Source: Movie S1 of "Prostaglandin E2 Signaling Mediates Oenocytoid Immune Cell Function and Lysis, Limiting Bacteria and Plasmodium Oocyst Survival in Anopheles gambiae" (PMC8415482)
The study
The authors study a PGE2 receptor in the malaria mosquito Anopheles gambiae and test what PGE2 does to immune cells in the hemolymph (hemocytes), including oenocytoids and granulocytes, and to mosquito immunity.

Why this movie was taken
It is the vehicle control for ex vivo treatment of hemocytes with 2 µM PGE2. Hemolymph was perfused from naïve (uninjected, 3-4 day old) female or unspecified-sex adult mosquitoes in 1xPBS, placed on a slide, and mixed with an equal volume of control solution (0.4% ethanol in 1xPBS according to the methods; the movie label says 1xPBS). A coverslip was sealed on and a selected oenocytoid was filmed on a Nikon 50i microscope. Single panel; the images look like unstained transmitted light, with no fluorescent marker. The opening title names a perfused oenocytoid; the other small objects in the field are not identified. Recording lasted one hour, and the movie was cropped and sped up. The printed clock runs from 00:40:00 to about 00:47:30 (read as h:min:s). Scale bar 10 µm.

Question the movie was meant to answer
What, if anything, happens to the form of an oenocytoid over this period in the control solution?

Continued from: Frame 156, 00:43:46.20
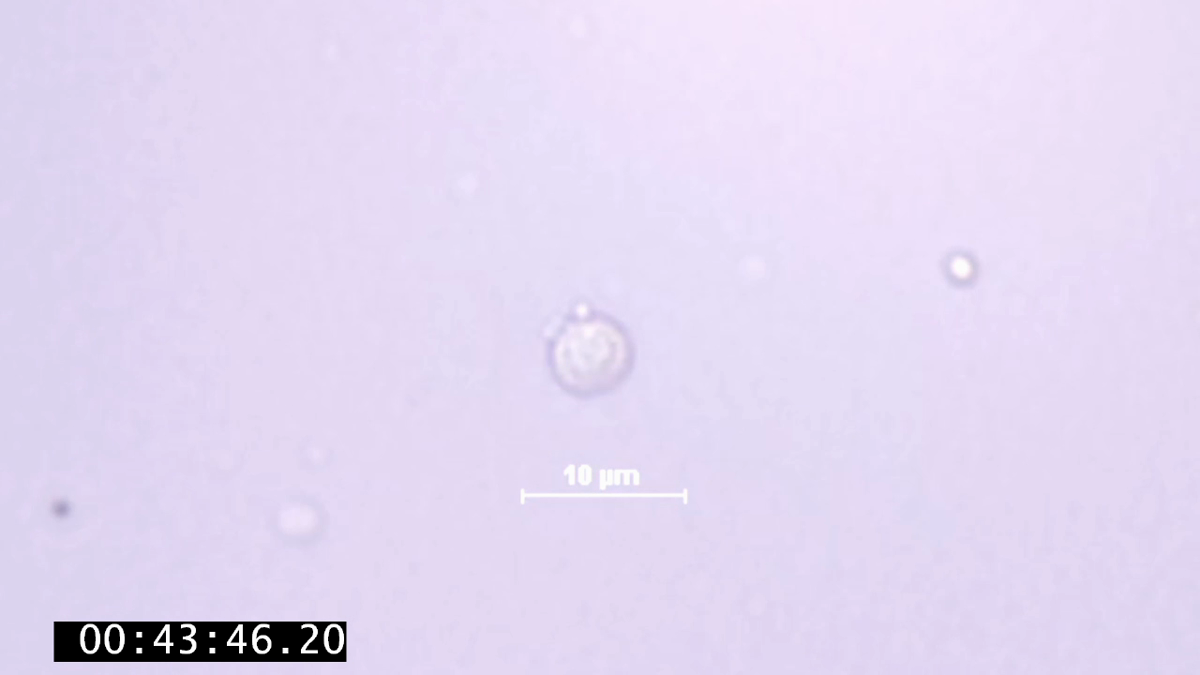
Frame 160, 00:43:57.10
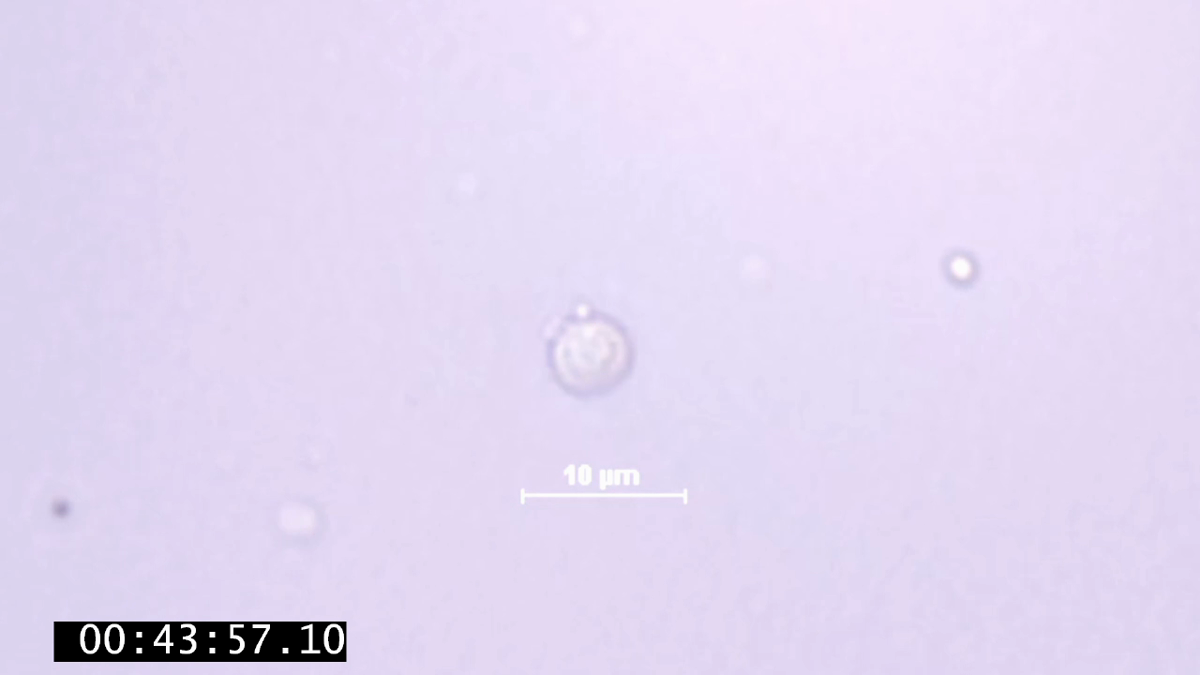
The oenocytoid does not visibly change over these 11 seconds. It remains round, unspread and about 5 µm across with an unbroken border, and the bead and cluster stay unchanged on its surface. The larger bodies elsewhere also stay in place, as expected if they are stuck to the glass, so they do not show whether fluid is moving past the cell.

Neither the cell nor the fluid beside it darkens, so there is no visible sign of melanin forming. That fits prophenoloxidase remaining inside an unlysed cell, but it is weak evidence. Released enzyme would still need activating proteases and a phenolic substrate, both probably diluted by the saline, and a slight darkening could go unnoticed in unstained light. The intact outline is therefore the better evidence against lysis.

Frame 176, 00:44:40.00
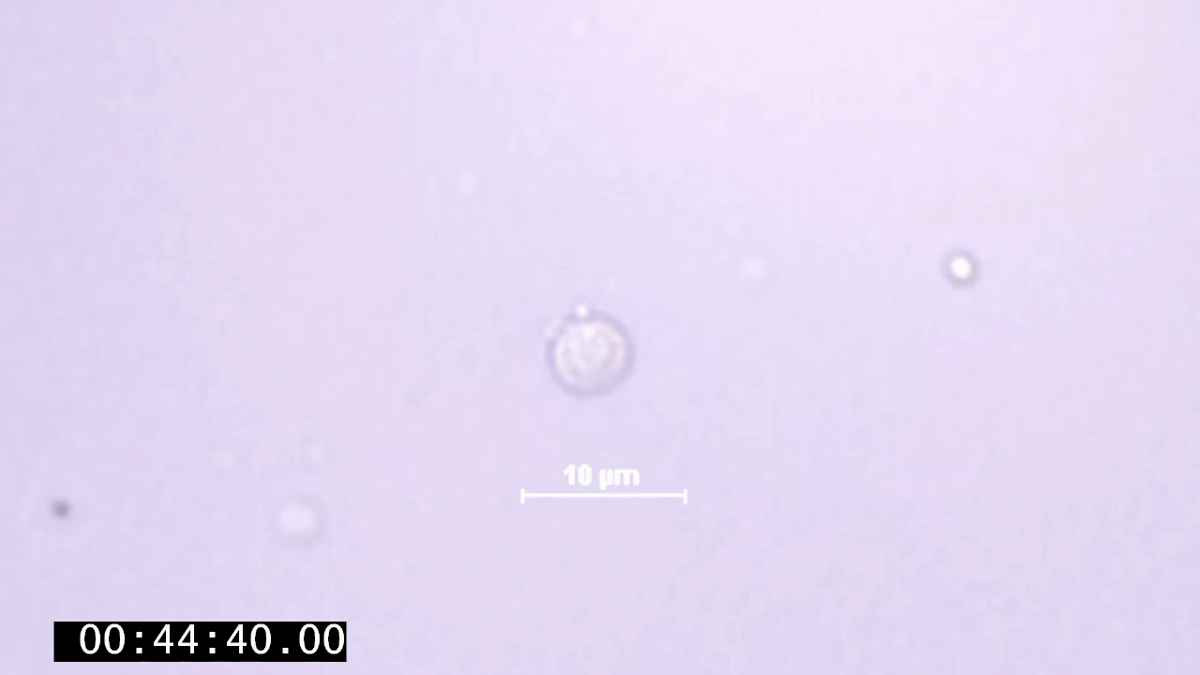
The oenocytoid does not visibly change over these 43 seconds, so it has now kept its form for more than four and a half minutes of filming. It stays round, unspread and about 5 µm across, its border is unbroken, and its contents still contrast with the saline. The bead and cluster keep their places. The cluster looks slightly crisper, but not beyond what a small focus shift would give, so this is not new blebbing.

The steady diameter also bears on the preparation. Evaporation from a leaking coverslip would concentrate the saline and draw water out of the cell, and no shrinkage is seen; the diameter has held to within about 1 to 2% since filming began. Any evaporation is therefore probably too slow to matter here, although a small leak at the edge could still move fluid under the coverslip. Nor does the cell break into the multiple blebs typical of late apoptosis, although earlier stages of cell death could not be seen without a stain.

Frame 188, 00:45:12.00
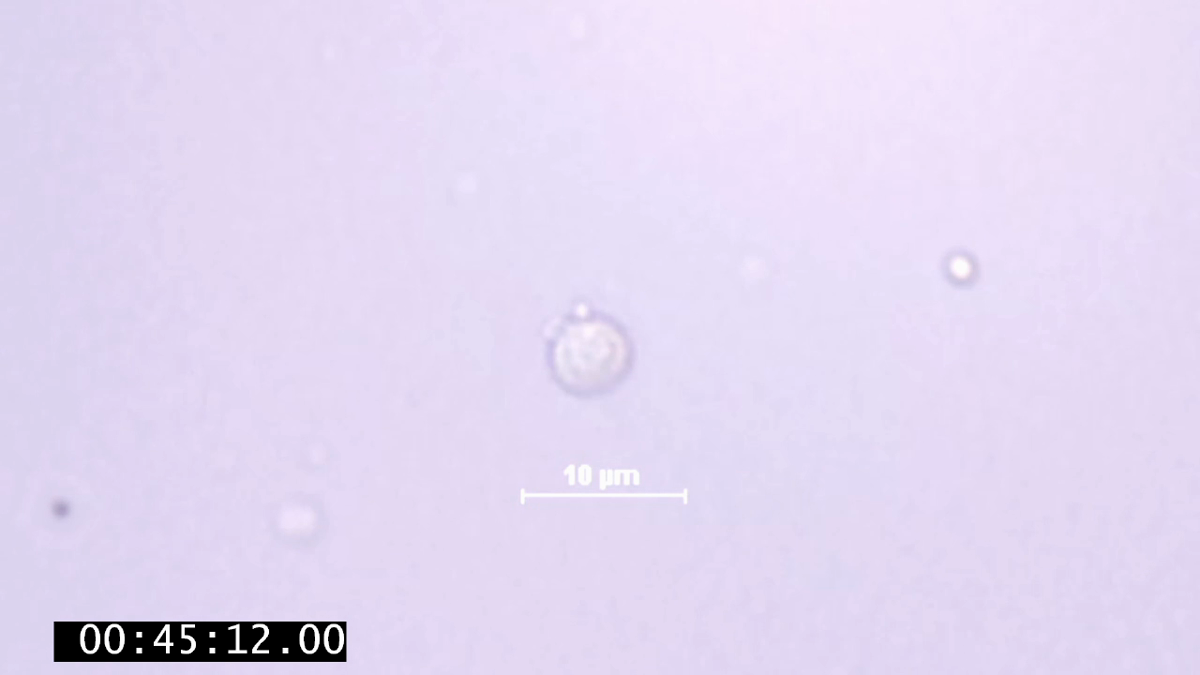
The oenocytoid does not visibly change over these 32 seconds, which brings the filming to more than five minutes without lysis. It stays round, unspread and about 5 µm across, its border is unbroken, and the bead and cluster neither grow nor detach. Nothing is seen leaving it.

The stable volume matters because the best-known route to oenocytoid lysis runs through volume. In Spodoptera, PGE2 acting on its receptor activates a sodium-potassium-chloride cotransporter, and the resulting osmotic gradient pulls water into the cell (PMC7912528). This cell shows no such swelling in the control solution. A living cell must also keep pumping ions to avoid slow swelling, so the stable volume fits working pumps but does not prove them. Nor does it show that the cell kept the size it had in the mosquito: it could have shrunk before minute 40, which might contribute to its small size, though this movie cannot test that.

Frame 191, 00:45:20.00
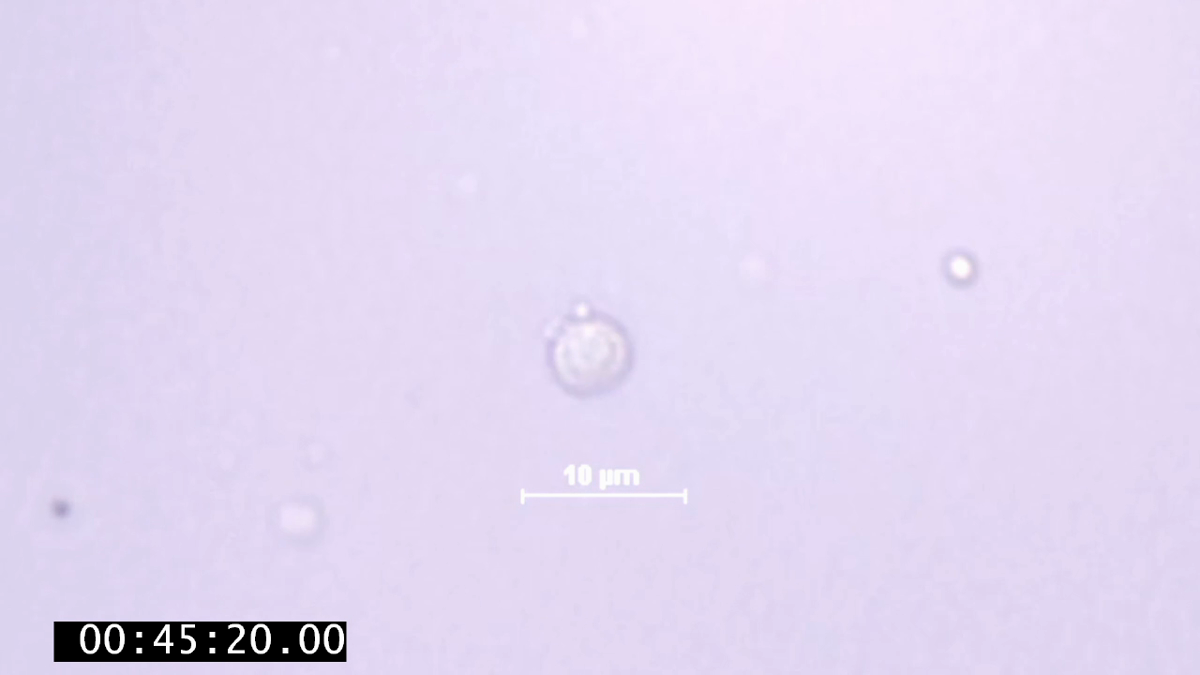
The oenocytoid does not visibly change over these eight seconds. It stays round, unspread and about 5 µm across, with an unbroken border and contents that still contrast with the saline. The cluster on its surface looks slightly fainter at the end, but it has flickered this much before while the bead beside it stayed put, so this is not evidence of shedding or of a bleb retracting.

Lysis could not easily have slipped between images taken about three seconds apart, because a burst cell does not reseal to its former contrast and outline, whereas a small bleb that came and went within that gap could be missed. The result also has limits as a control: this is one selected cell, already intact at minute 40, so it shows that lysis in the control solution is not inevitable, not how often it happens.

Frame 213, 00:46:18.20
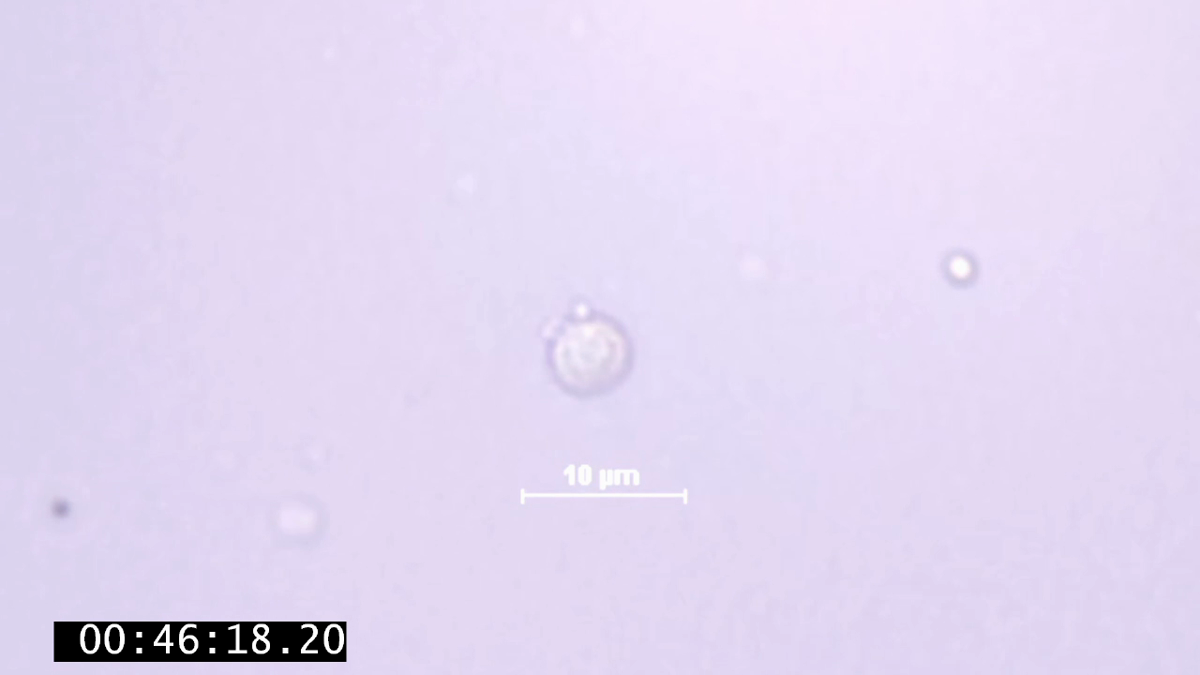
The oenocytoid does not visibly change over these 58 seconds, making more than six minutes of filming without lysis. It remains round and about 5 µm across with an unbroken border, and the bead and cluster neither grow nor detach.

Its stillness suggests that it is anchored. Thermal motion should move a free 5 µm sphere in saline by micrometres in a minute and turn it by tens of degrees, or somewhat less close to glass. Yet the cell stays put, and the bead and cluster keep the same angles on its edge. My earlier phrase "resting lightly" therefore probably understates the contact: the cell seems to stick at one or more points, or to be pinned, without spreading. Passive sticking to bare glass in protein-poor saline could do this without active adhesion, so it does not argue against an oenocytoid. An anchored cell also gives no clue to whether the bead is membrane or debris.

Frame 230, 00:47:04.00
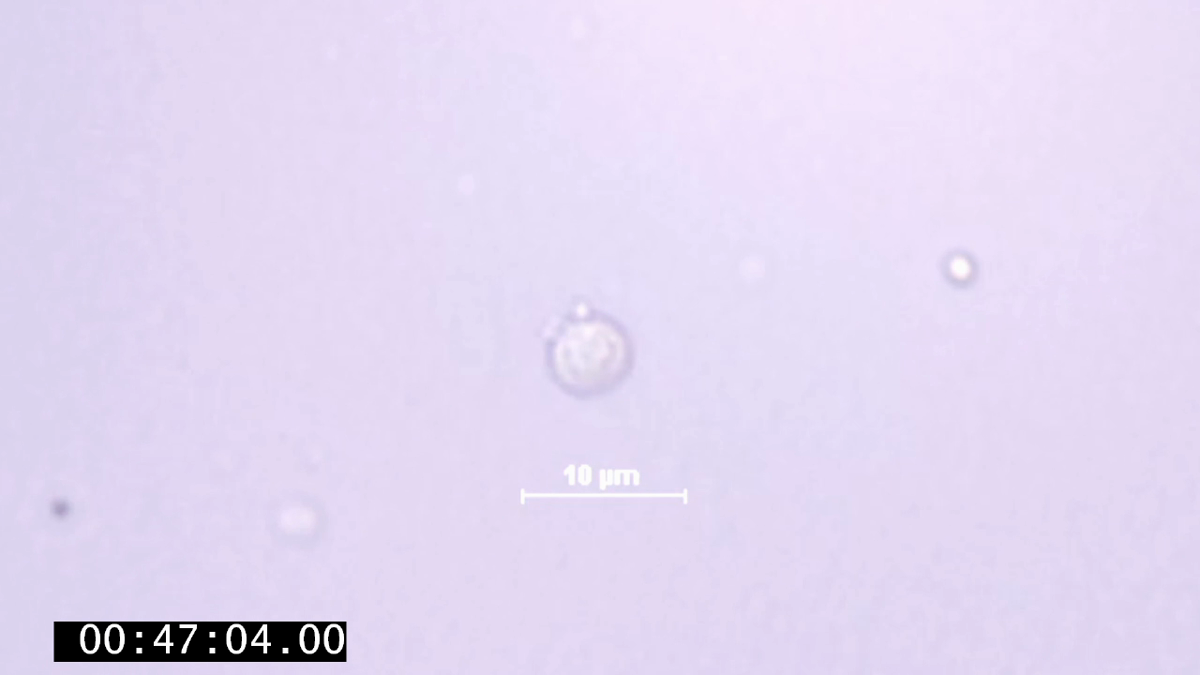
The oenocytoid does not visibly change over these 46 seconds, which brings the filming to just over seven minutes without lysis. It stays round and about 5 µm across with an unbroken border, its contents still contrast with the saline, and the bead and cluster keep their size and angles on its edge. This again fits an anchored cell at a stable volume. A faint out-of-focus body a few micrometres from the cell flickers in contrast but does not move, so it gives no evidence of shedding or attachment.

What the control rules out depends on the solution. If it contained ethanol, as the methods state, then that low dose did not visibly break this cell down during filming. Ethanol crosses membranes readily, so it would not be expected to cause lasting osmotic swelling. If it was plain PBS, as the movie label says, the movie tests saline and handling but not the solvent.

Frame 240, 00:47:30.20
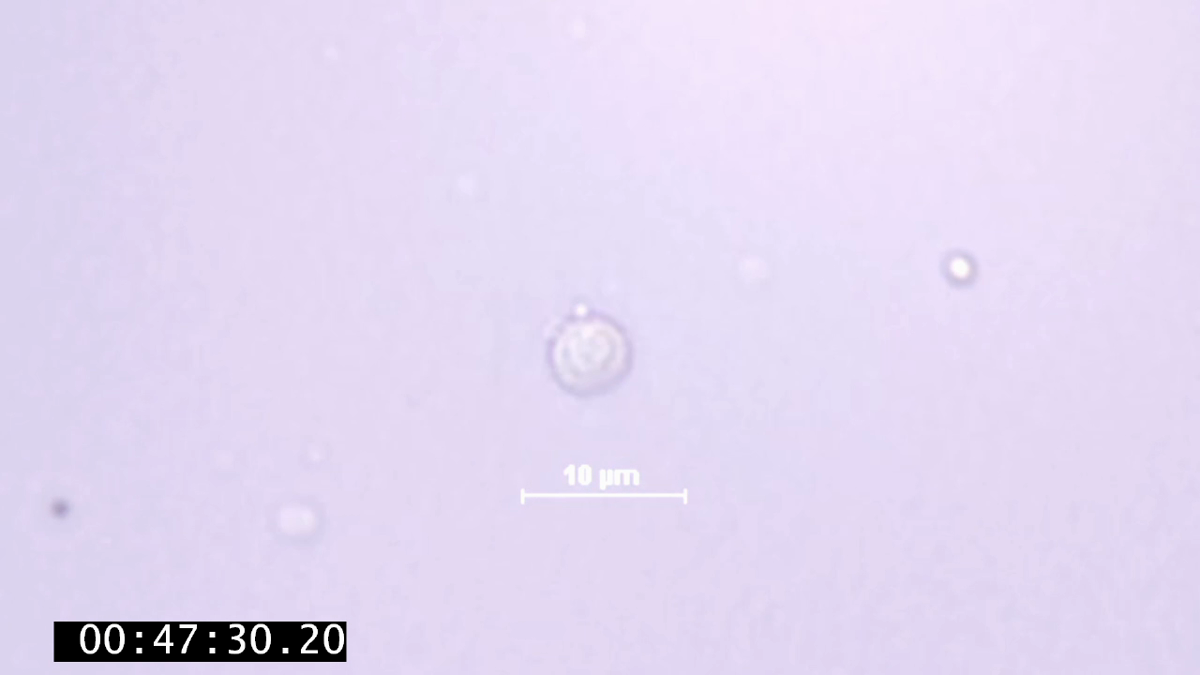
The oenocytoid ends the movie in the form in which it began, with no visible change over these last 26 seconds. It is round, unspread and about 5 µm across, with an unbroken border and the bead and cluster still in place. The inner rings look slightly different in the last images, but a stuck body far from the cell changes with them, so this is an imaging effect and shows neither shedding nor internal rearrangement. The origin of the bead and cluster remains unresolved.

For about seven and a half minutes, then, this cell shows no swelling, active blebbing or lysis in the control solution, and its interior keeps nearly the same pattern from beginning to end. In other work, *Plasmodium* ookinetes disrupt the lining of the mosquito gut, and contact of gut bacteria with the epithelium raises PGE2 (PMC7912528). A cell from a naïve mosquito, diluted in saline, probably meets little of it, so the stability fits an absent lysis signal. An interior this still would also fit a cell that is no longer active. Only matched PGE2-treated cells could show that the signal matters, and this movie cannot show whether the cell is responsive or even alive.

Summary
Oenocytoids are circulating hemocytes that make prophenoloxidase, the precursor of the enzyme that drives melanization. From other work in insects, they probably release it largely by rupturing. In the moth Spodoptera, PGE2 triggers that lysis by activating an ion cotransporter that draws water into the cell (PMC7912528). This control asks whether a cell in vehicle would break down anyway.

From 00:40:00 to 00:47:30 the labelled oenocytoid stays intact: round, about 5 µm across and unspread, with an unbroken border and contents that still contrast with the saline. Its diameter holds to within about 1 to 2%, so its volume is stable during filming, although any adjustment to the saline may have finished earlier. A small bead and a fainter cluster stay on its surface without growing. Free particles drift past at about 1 µm per second. At about 00:41:14 one passes the cell's flank. A second lingers about 1 µm from the opposite border between 00:41:25 and 00:41:33, then leaves. A third crosses the field from 00:42:42, about 4 µm from the border at its nearest. None stays attached. The cell neither drifts nor turns, so it is probably stuck to the glass or pinned. Unstained light cannot show whether it is alive.

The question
In the control solution, the oenocytoid's form does not visibly change. The movie answers this clearly for the outer form of this one cell during these seven and a half minutes: 00:40:00, 00:40:58, 00:43:17, 00:45:12 and 00:47:30 show the same round outline and diameter, with no swelling, active blebbing or lysis. Blebs lasting less than about three seconds could be missed, but lysis could not. In the companion movie with PGE2 (S2), over the same clock period, one oenocytoid abruptly loses the contrast of its border between 00:45:54 and 00:45:57 and then collapses around its granules.

It answers only partly for oenocytoids in general. One selected cell gives no lysis rate, the rest of the hour is not shown, and the label and methods disagree about ethanol. Comparing one control cell with one treated cell fits an effect of PGE2 but does not establish it.

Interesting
1. The cell's interior is unusually still: its pattern barely changes over minutes. In the PGE2-treated oenocytoid before lysis, and in an oenocytoid in control solution from the GFP-silenced mosquitoes (S5), the granules visibly rearrange within about two minutes. This cell may simply have few resolvable granules, or it may be inactive or dead, which would weaken it as a control. I am confident of the difference, not of the cause. A viability dye, or adding PGE2 afterwards to test whether it can respond, would help.

2. The cell is about 5 µm across, below the 8 to 15 µm given for *Anopheles gambiae* oenocytoids and at the low end of prohemocyte size (PMC10799387). The PGE2-treated oenocytoid measures about the same, while the one in S5 measures about 8 µm. It could be a small or shrunken oenocytoid, a prohemocyte, or a scale-bar error shared by the first two movies. Staining for prophenoloxidase after filming, with a calibrated scale, would test this.

3. The cell stays put although free particles pass it in broadly one direction, which suggests a slow flow. Passive sticking to glass is my best guess, with moderate confidence. Coating the glass with albumin should free a passively stuck cell, and interference reflection imaging would show the contact.

4. The bead and cluster persist at fixed places on the cell's edge. Stalled blebs or adhering debris both fit; active blebbing is unlikely. A membrane dye with focal stacks would show whether they are continuous with the cell membrane.

